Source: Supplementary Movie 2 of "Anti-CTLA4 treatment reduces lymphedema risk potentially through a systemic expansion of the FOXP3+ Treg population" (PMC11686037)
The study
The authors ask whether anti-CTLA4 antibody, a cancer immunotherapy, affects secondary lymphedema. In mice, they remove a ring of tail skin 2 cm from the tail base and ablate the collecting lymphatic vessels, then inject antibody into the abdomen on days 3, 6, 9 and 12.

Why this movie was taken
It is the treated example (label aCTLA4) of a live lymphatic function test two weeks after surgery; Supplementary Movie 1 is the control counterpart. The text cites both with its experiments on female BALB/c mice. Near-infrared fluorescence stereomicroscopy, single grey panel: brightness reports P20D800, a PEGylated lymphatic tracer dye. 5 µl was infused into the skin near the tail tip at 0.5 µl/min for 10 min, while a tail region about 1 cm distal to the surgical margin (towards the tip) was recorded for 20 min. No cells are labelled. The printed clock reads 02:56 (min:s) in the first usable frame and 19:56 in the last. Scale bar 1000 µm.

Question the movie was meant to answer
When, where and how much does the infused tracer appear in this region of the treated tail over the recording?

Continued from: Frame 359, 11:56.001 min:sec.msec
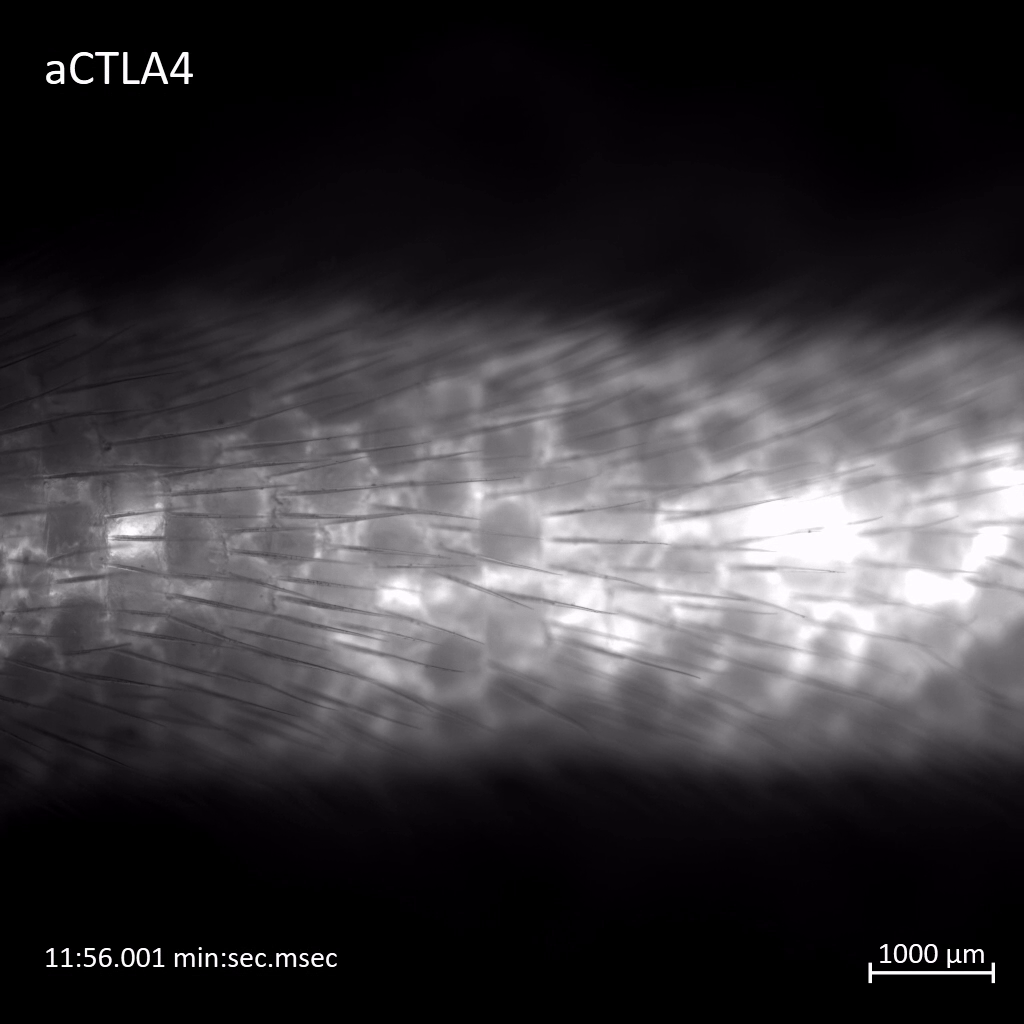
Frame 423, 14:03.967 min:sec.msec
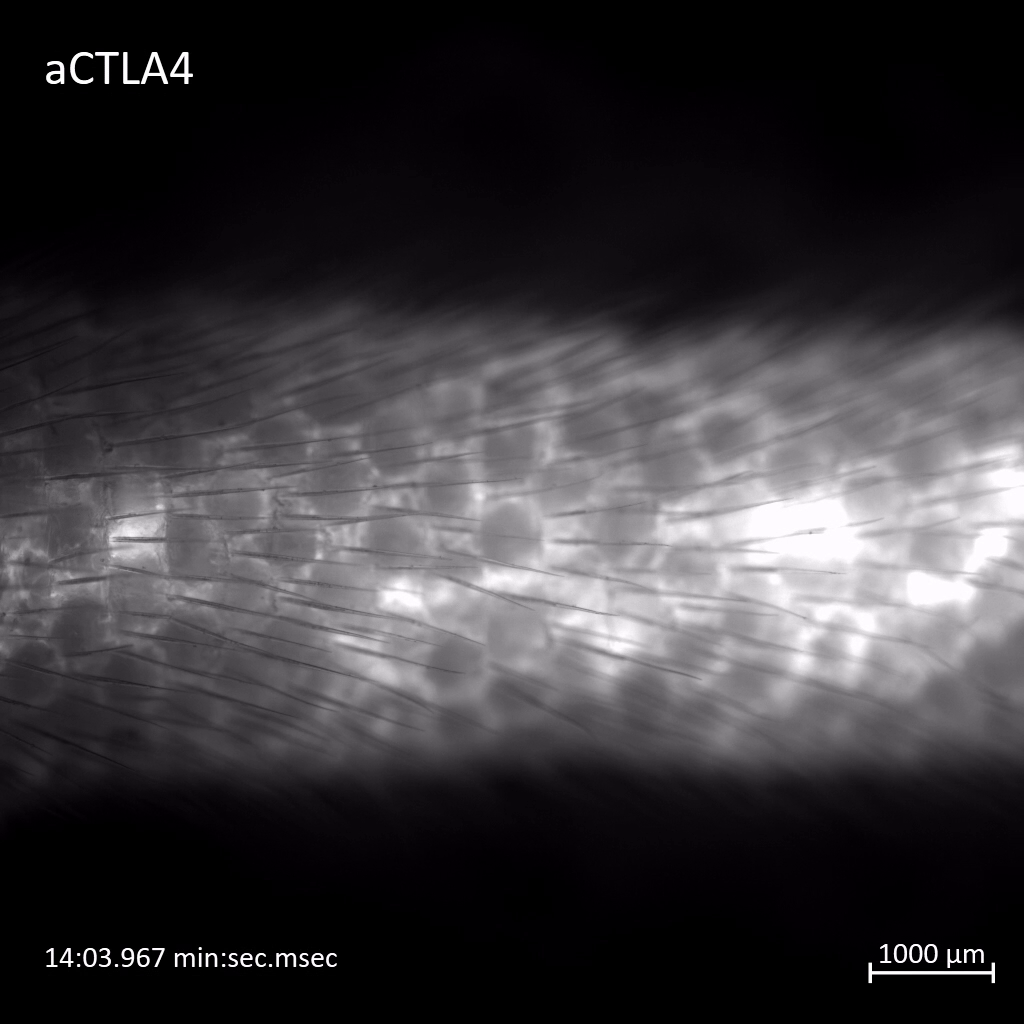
The path contracts slowly but strongly as the skin begins to lose tracer where it had loaded most. A scale-sized patch of tissue between the midway path and the main focal site suddenly darkens by about 14% at 14:03. It has done so about every 25 to 35 s throughout this interval, recovering within about 10 s each time, while the hairs crossing it stay put to within a few micrometres. This is therefore vessel emptying, not a tissue or focus shift. The midway stretch beats about three times a minute, the stretch tip-side of it only about two, and the base-side stretch still about five, so the segments remain uncoordinated.

Between beats the midway path dims slightly further, consistent with onward drainage or spread into neighbouring dermis. The focal site stops spreading and its saturated area shrinks slightly, to roughly 0.9 mm, so inflow there no longer exceeds loss. The patch closer to the base passes its peak and loses about 5%. The capillary-like mesh persists. Most tracer is still retained about four minutes after the presumed end of infusion: pumping continues, but net removal is slow and patchy.

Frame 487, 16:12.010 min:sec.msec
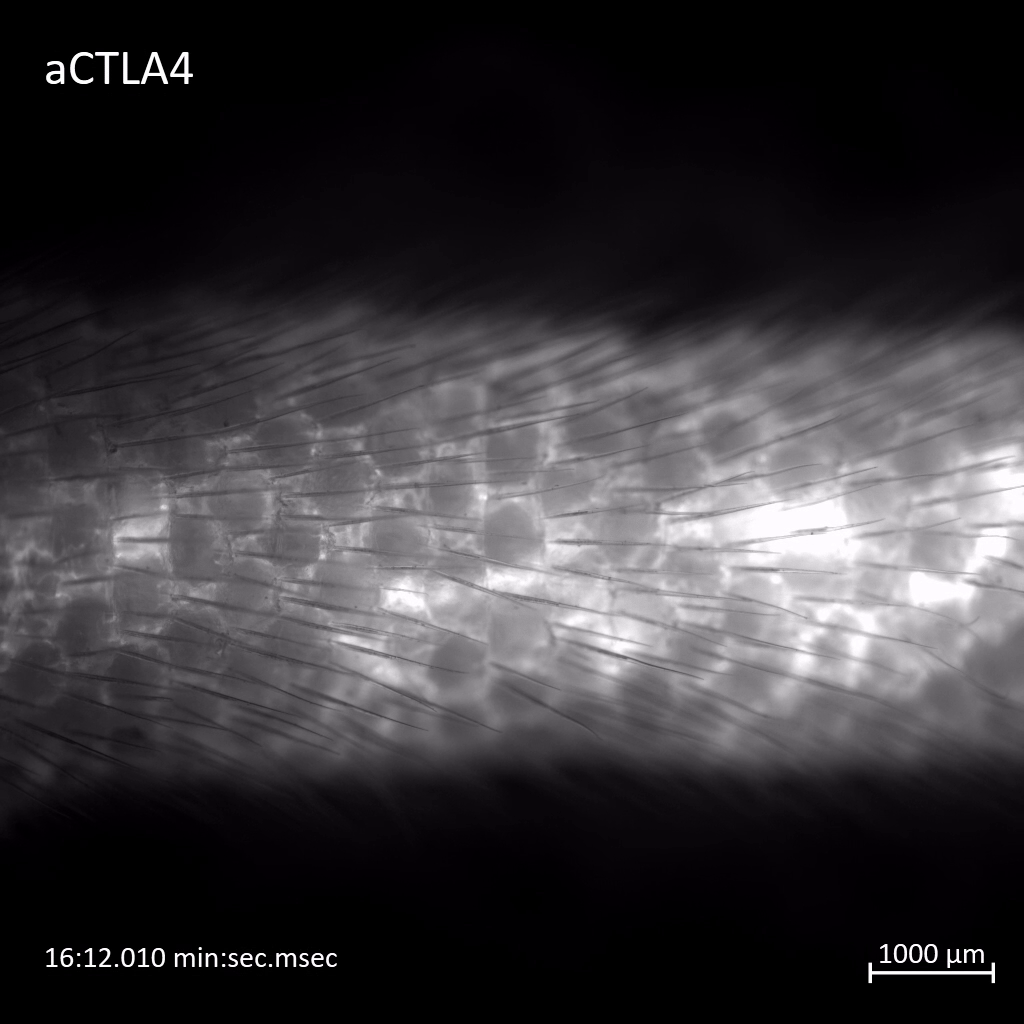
The skin loses only a little tracer over these two minutes, while slow pumping continues. The site that darkened at 14:03 recovers in about 10 s and darkens again four times, near 14:26, 14:58, 15:46 and 16:14. Its emptying and refilling is a repeating contraction at about two a minute. The midway stretch keeps about three, and the base-side stretch four or five, though its dips are now only about 6% deep, perhaps because less tracer remains inside the vessel relative to the surrounding haze.

Region-wide signal changes by only about 2%. The patch closer to the base fades most, by about a tenth, so it is not a stagnant pool. The saturated areas of the main focal site and the tip-side patches shrink somewhat, though a sharper focus late in the interval explains part of this. That focus also outlines finer bright borders around many scales; this does not show new filling, and scale edges may contribute to the mesh pattern. About six minutes after infusion presumably ended, the skin load fits poorly draining capillaries or tracer leaked into dermis, which contraction of the path empties only slowly.

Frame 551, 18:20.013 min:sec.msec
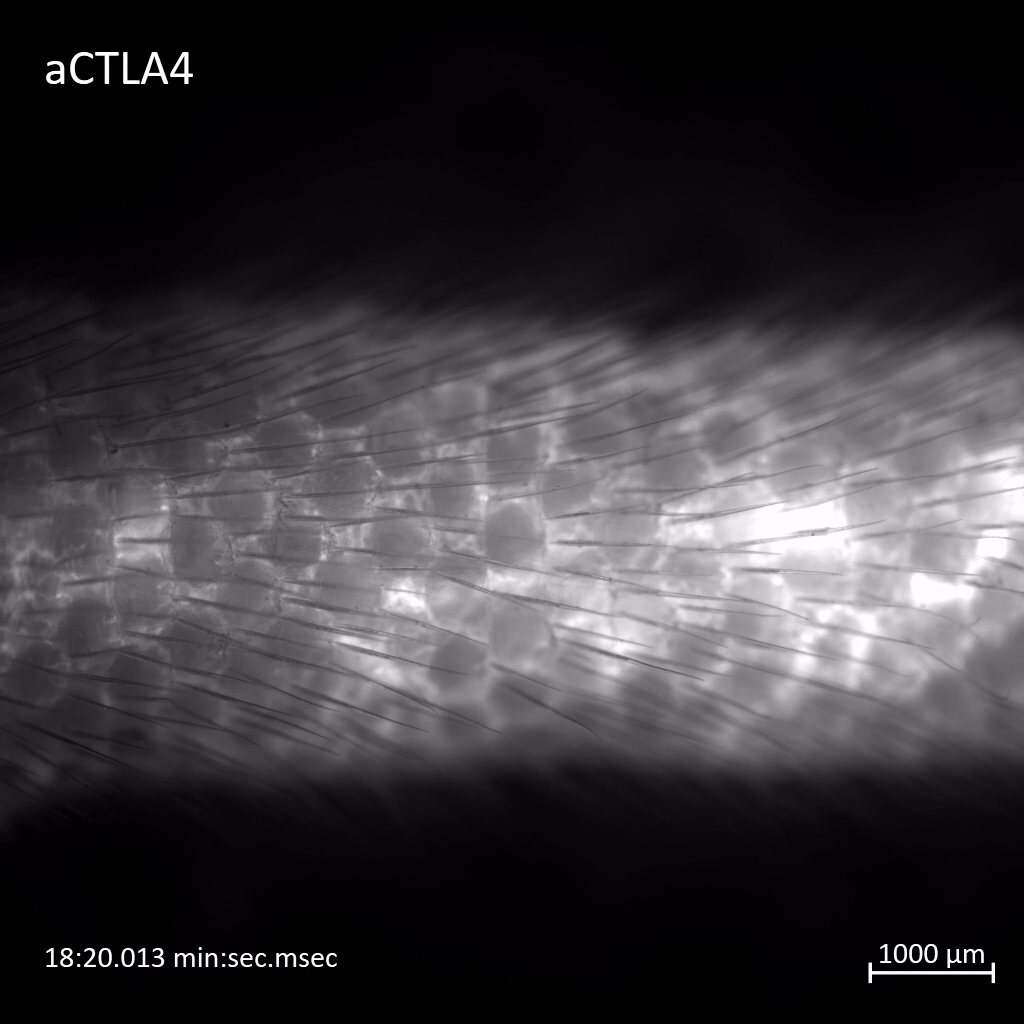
The skin keeps nearly all its tracer for another two minutes, with a slight, gradual loss, and part of the pumping fades. The branch-like site beside the path contracts near 16:40 and again, more weakly, near 17:10, then shows no further clear beat. The midway stretch still empties about three times a minute by roughly 10%, and the base-side stretch beats six or seven times a minute but only about 5% deep. Falling filling pressure could silence one segment first, although anaesthesia could also slow the muscle.

The patch closer to the base loses about another tenth, more than its surroundings, and the midway path fades slightly. The saturated area of the main focal site shrinks, with dimming clearest on its tip-facing side and along one flank rather than toward the base. Tracer may be draining onward, spreading into dermis or receiving less inflow from the tip. Photobleaching alone would not single out these sites. The two tip-side patches dim only slightly and no new region fills. About eight minutes after infusion presumably ended, most of the load still sits in slow-draining capillaries or leaked into dermis. The movie alone cannot say whether anti-CTLA4 altered drainage.

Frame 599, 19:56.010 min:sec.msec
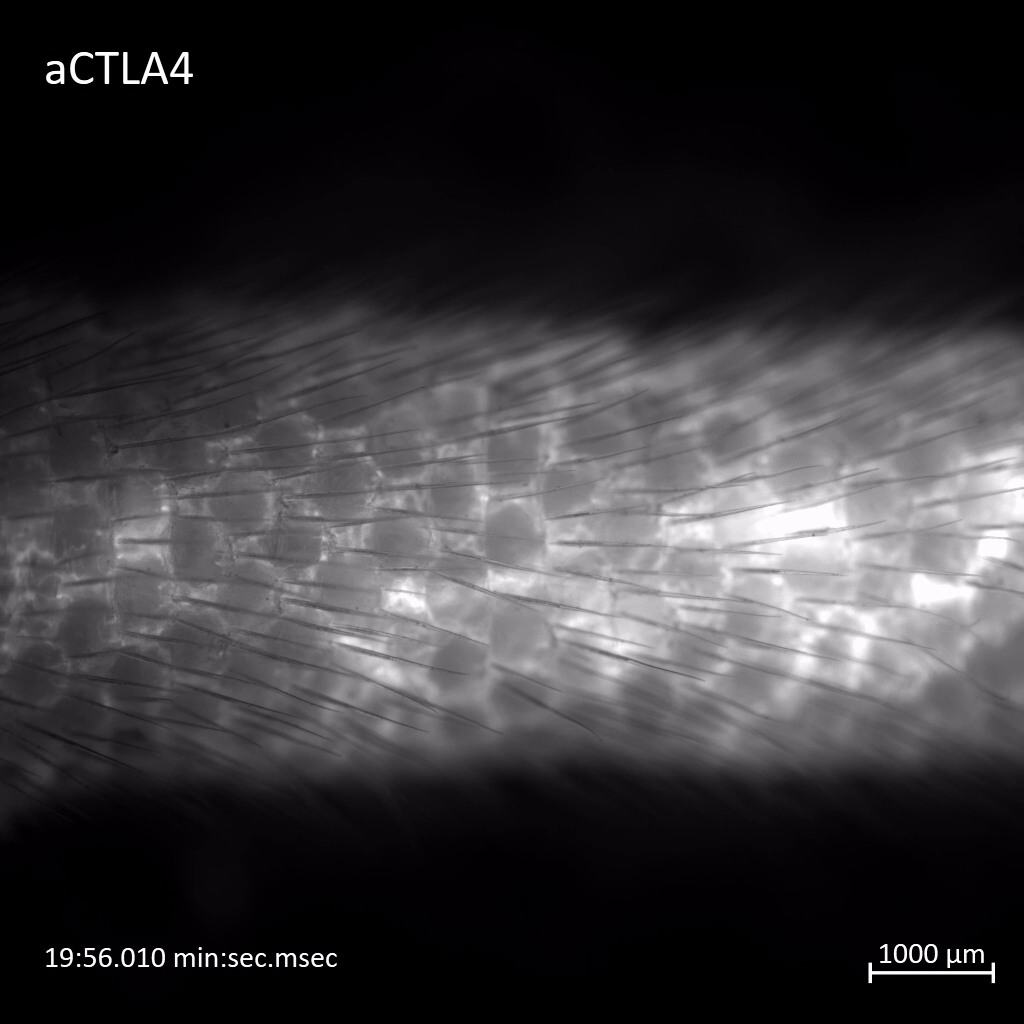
The skin keeps most of its tracer to the end, about ten minutes after infusion presumably stopped, while the path still contracts weakly. The base-side stretch beats about six times a minute, only about 4% deep, the midway stretch about twice a minute by roughly 9%, and the branch-like site is quiet. The saturated area of the main focal site shrinks further, again more on its tip-facing side and one flank than toward the base. The tip-side patches dim slightly, and the patch closer to the base keeps fading, now more than a quarter below its peak. Onward drainage, spread into dermis and dwindling inflow could all contribute.

Over the whole test, tracer arrives along preferred paths, reaches the base-side end by about 04:18, spreads through a probable capillary mesh, loads most heavily toward the tip, then largely stays. Rhythmic segmental contractions run along the lead path from about 04:10 to the end, fastest during infusion. Collectors distal to the wound therefore probably survive and pump, yet the skin empties slowly, which fits resistance downstream with dermal backflow. Whether anti-CTLA4 changes this requires comparison with the control.

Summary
Tail skin clears interstitial fluid through initial lymphatics in the dermis, which normally feed pumping collectors that run toward the tail base. Here the collectors were ablated at the wound two weeks earlier, so infused tracer tests what the vessels distal to it can still carry.

Tracer entered from the presumed tip side at about 02:40, along two narrow paths. Its front moved baseward at tens to about 200 µm/s, too fast for diffusion, and crossed the view by about 04:18. From about 04:10 the lead path showed repeated sharp dimming and refilling, best explained by contraction of a collecting vessel. Its segments kept different rhythms, up to about nine beats a minute, and most slowed after 10:54. Meanwhile tracer spread sideways, bright rims emerged around dim islands, probably a filling capillary mesh, and fixed patches loaded to saturation.

If the clock began with infusion, supply ended near 10:00. Signal levelled off near 11:00 and fell only about 5% by 19:56. Collectors here therefore probably still pump, but the skin empties slowly, which fits downstream resistance with dermal backflow; leakage into dermis may contribute.

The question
When: tracer first appears at 02:40, reaches the base-side end by 04:18, rises strongly to about 10:30, peaks near 11:50 and declines slightly by 19:56. Where: it begins in two lengthwise paths, fills most of the visible width (05:12 to 09:48), and stays heaviest on the tip side, with lesser patches midway and toward the base. How much: relative to its peak, region-wide signal is roughly a quarter at 05:12, two thirds at 08:20, nine tenths at 09:48 and about 95% at the end; the brightest patches saturate, so their true amounts are hidden. In the control movie, tracer enters at about 05:56, reaches the base-side end near 09:10 and plateaus much dimmer, with little visible mesh and sparser dips of about one a minute. Treated tracer thus arrives earlier and fills more in this pair, but one animal each, possibly with different display settings, cannot establish an anti-CTLA4 effect. Passage across the wound is out of view.

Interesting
1. The lead path contracts in segments that do not beat together: near 08:00 about nine, seven and six times a minute from tip side to base side. The fastest segment loses its rhythm about a minute after infusion presumably ends. Pumping is fairly certain, because dips are local, repeat, and leave overlying hairs still. Pressure dependence is likely, since collectors are known to beat faster at higher pressure (PMC12425481). In the base-side stretch each dip seems to start nearer the wound and run tipward; confidence is low at one image every 2 s. Faster imaging, with lymphatic muscle relaxed pharmacologically as a test, would settle both.

2. A few fixed sites load far more than neighbouring skin. The tip-side ones hold most tracer to the end, while the patch nearer the base loses over a quarter of its peak. They could be dilated, slow-draining capillaries or leaks into dermis. Unsaturated imaging, then LYVE1 and podoplanin staining of the same sites, would show whether tracer lies inside vessels.

3. Bright rims surround scale-sized dim islands. They probably mark the capillary mesh lying between scales, with moderate confidence, because scale edges also shape the light and the rims look finer when focus sharpens. Whole-mount lymphatic staining matched to the live image would test this.

